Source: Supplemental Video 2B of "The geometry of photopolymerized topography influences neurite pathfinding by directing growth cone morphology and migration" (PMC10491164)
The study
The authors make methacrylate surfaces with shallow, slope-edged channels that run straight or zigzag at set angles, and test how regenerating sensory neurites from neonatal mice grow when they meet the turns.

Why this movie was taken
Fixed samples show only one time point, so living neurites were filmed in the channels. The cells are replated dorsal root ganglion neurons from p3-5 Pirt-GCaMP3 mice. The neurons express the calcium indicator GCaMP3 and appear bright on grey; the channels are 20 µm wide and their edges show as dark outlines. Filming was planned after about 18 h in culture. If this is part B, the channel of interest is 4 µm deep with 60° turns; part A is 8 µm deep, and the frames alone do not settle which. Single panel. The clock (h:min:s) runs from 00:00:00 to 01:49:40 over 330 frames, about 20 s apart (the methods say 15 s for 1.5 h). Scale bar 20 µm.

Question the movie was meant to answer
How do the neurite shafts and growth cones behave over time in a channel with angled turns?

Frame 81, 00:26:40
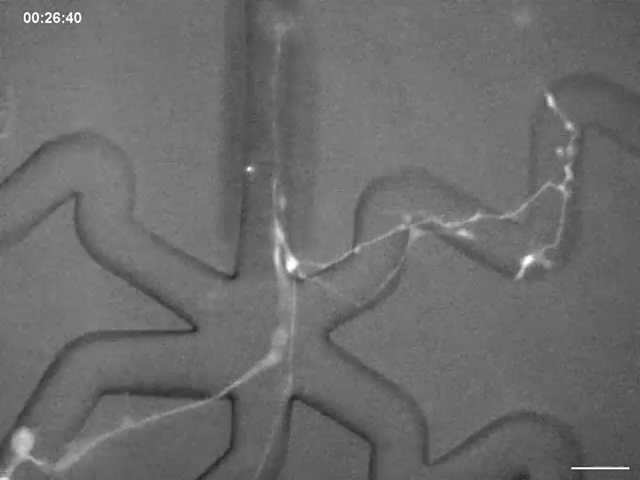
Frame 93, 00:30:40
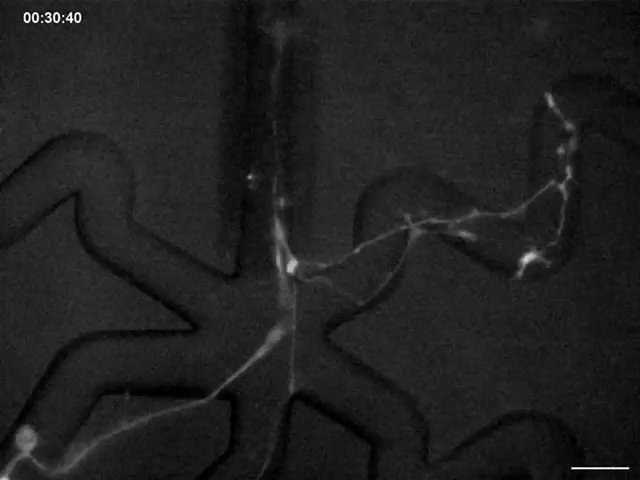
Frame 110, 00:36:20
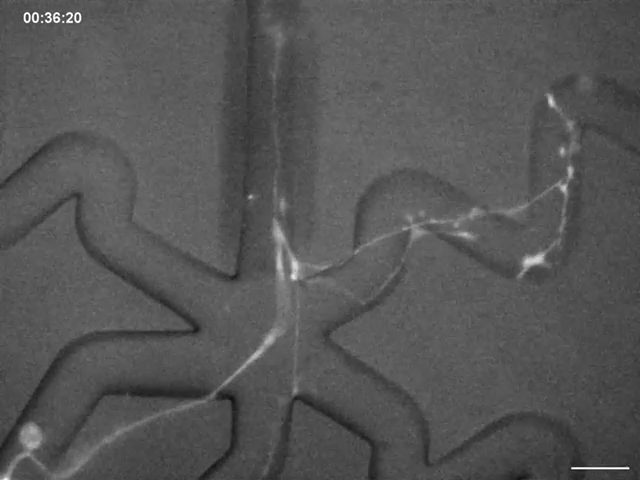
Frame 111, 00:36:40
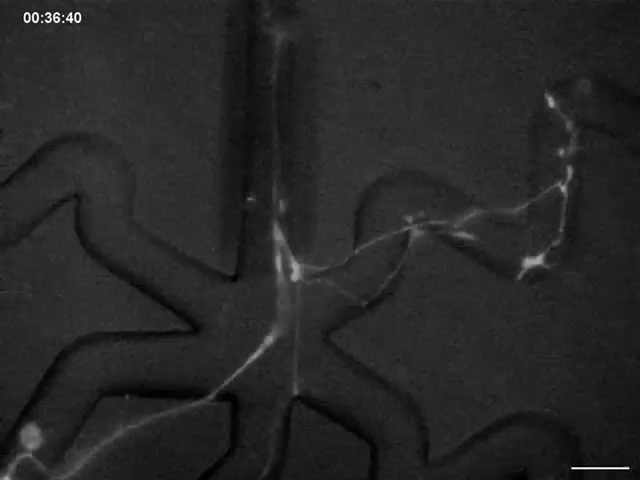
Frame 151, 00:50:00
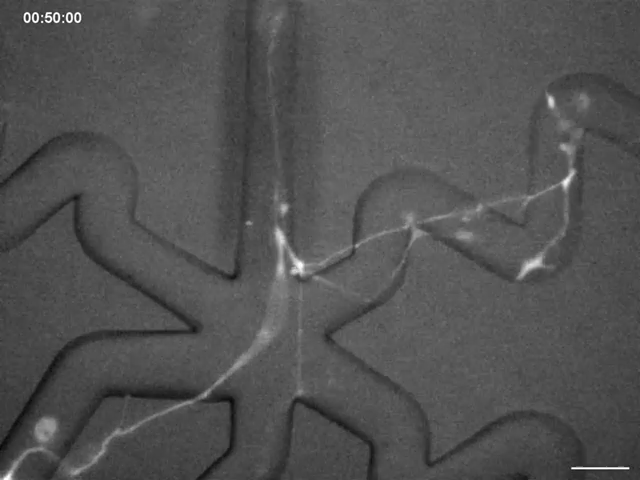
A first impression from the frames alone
A small bright body travels along a channel wall and rounds an inner corner. Seen: a compact bright body sits beside the left wall of the straight channel for about the first 28 min, with short transverse spikes around frames 38-52. It then moves steadily along the wall toward the junction, roughly 35 µm in about 47 min (rough reading, about 0.7-0.8 µm/min). It reaches the corner near frames 217-226, passes round it by frames 236-245, goes up to about 10 µm further toward the mouth of the adjoining arm, then blurs by frames 273-283. The notes omit it and say no main tip advanced. Inference: it could be the growth cone of a very thin neurite, a small migrating cell, or cargo or debris carried by an unseen process. The pause, wall-following and turn argue against simple drift. If it is a growth cone, it is the only turn negotiation in this movie, and it hugs an inner corner while the established shafts cut across. No trailing shaft is clearly seen.

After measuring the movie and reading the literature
Bright speck travels along wall, rounds a corner
In one movie, one tiny bright speck beside a channel wall sits still for nearly half an hour, then creeps about 36 µm along the wall and round an inner corner with no visible nerve fibre behind it; what moves it is untested, though a dim speck that comes to meet it hints at an unseen crawling cell.

What moves this body could not be tested: the movie has no membrane, glial or neuronal marker, and the one supplement table that might describe it was not readable. What follows rests on one body, one corner and one movie.

The motion itself is clear. The body rests beside the left wall of the straight channel for about 28 min, changing shape: stretched along the wall, then straddling its edge with transverse projections, then compact. From frame 85 it creeps 36 µm in 46 min at roughly 0.6-1.2 µm/min, rounds the inner corner at about frames 223-236 without slowing, and fades roughly 7 µm beyond it near frame 280. Whether it entered the arm is not shown.

The first reader offered growth cone, small cell, or cargo. Along the wall already covered no ridge appears after passage, while the same measure finds three visible thin neurites. An ordinary visible neurite is therefore unlikely; a much fainter shaft, or one hidden in the dark wall trough, is not excluded.

A second set of objects was missed in the first reading. Dim specks lie in and beside the upper-left arm, and two of them advance along the wall top towards the body. The gap to the leading speck shrinks from 34 µm at frame 46 to 8 µm at frame 118; it then turns back. Opposite motion so close by argues against drift in the medium.

This suggests, but does not show, that the specks belong to a dim crawling cell that picked up or attached to the body. These cultures are mixed, Fig. 6 shows dim spindle cells, and one of three other movies has a haze and specks creeping as a group. Several measurements go against it. The body starts while the nearest visible speck is still 25-28 µm away. Clear joint travel after the meeting is only about 2 µm over 6 min before the two cannot be separated. No cell outline appears in a comoving average, and some apparent links of the chain are wall residue. I therefore give this reading about 45%, ahead of a self-moving small cell or fragment at 30% and a growth cone at 20%.

No other movie of the three shows a lone body rounding a corner. I did not find the event in the paper. The nearest opened work describes Schwann cells that crawl, reshape and sometimes reverse on flat laminin. This event should not be counted as a growth cone negotiating a turn; a membrane dye and a glial label would decide.

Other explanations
(1) The body is itself a small motile cell or a self-moving detached fragment, about 30%. For: it reshapes, pauses and bears faint projections of a few µm; it started before the specks arrived. Against: the leading speck's reversal would be chance or adhesion. (2) Growth cone on a very thin neurite, about 20%. For: size, changing spikes, speed, wall-following. Against: no shaft behind it. Local ridge height on the covered path, worked out from a check, is +2.1 before, +2.1 and +1.7 after, +2.9 late; three visible thin neurites give about +9, +6 and +5 at their own peaks. A much fainter shaft, or one lying in the dark wall trough, is not excluded. (3) Retraction of an unseen process joining body and specks; part of the main reading, and it fits the shrinking gap, but no process is seen. (4) Passive drift, stage shift or particle swapping, about 5%: no lost track f85-265, little stage shift, specks moving the other way.

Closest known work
Nearest opened: PMC3522601 (passages): isolated Schwann cells on laminin crawl in uni-, bi- and multipolar modes, change shape within half an hour and sometimes reverse. Same: crawling with shape change. Differs: flat coverslips, visible cells, no bright cargo, no corner; its rates are in a plot I did not read. What is left as new is one bright body going round one channel corner with no visible shaft. PMC10491164 and PMC10993768 (opened): same cultures and channels, neurites only; the journal version's reference list names earlier work by the group on Schwann cell growth on patterned methacrylates (not opened). PMC10227080 and PMC8079151 (abstracts only): glia take up neuron fragments, in flies and worms. PMC10924819 (abstract only): growth cones on migrating neurons.

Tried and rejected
The first tracking scripts failed and were rerun. Tracker positions after about f277 are noise and were discarded. Bins f139-162 have a poor background fit. Wall-edge residue near (234,274) was removed from the count of specks. Single-speck tracking in the arm was lost and replaced by per-bin peaks, linked by hand for the leading speck. A companion at (253,258-266), f199-216, may be the leading speck or a projection of the body; not decided. Search for a trailing shaft was negative at the level of visible thin neurites. Comoving average: no cell outline.

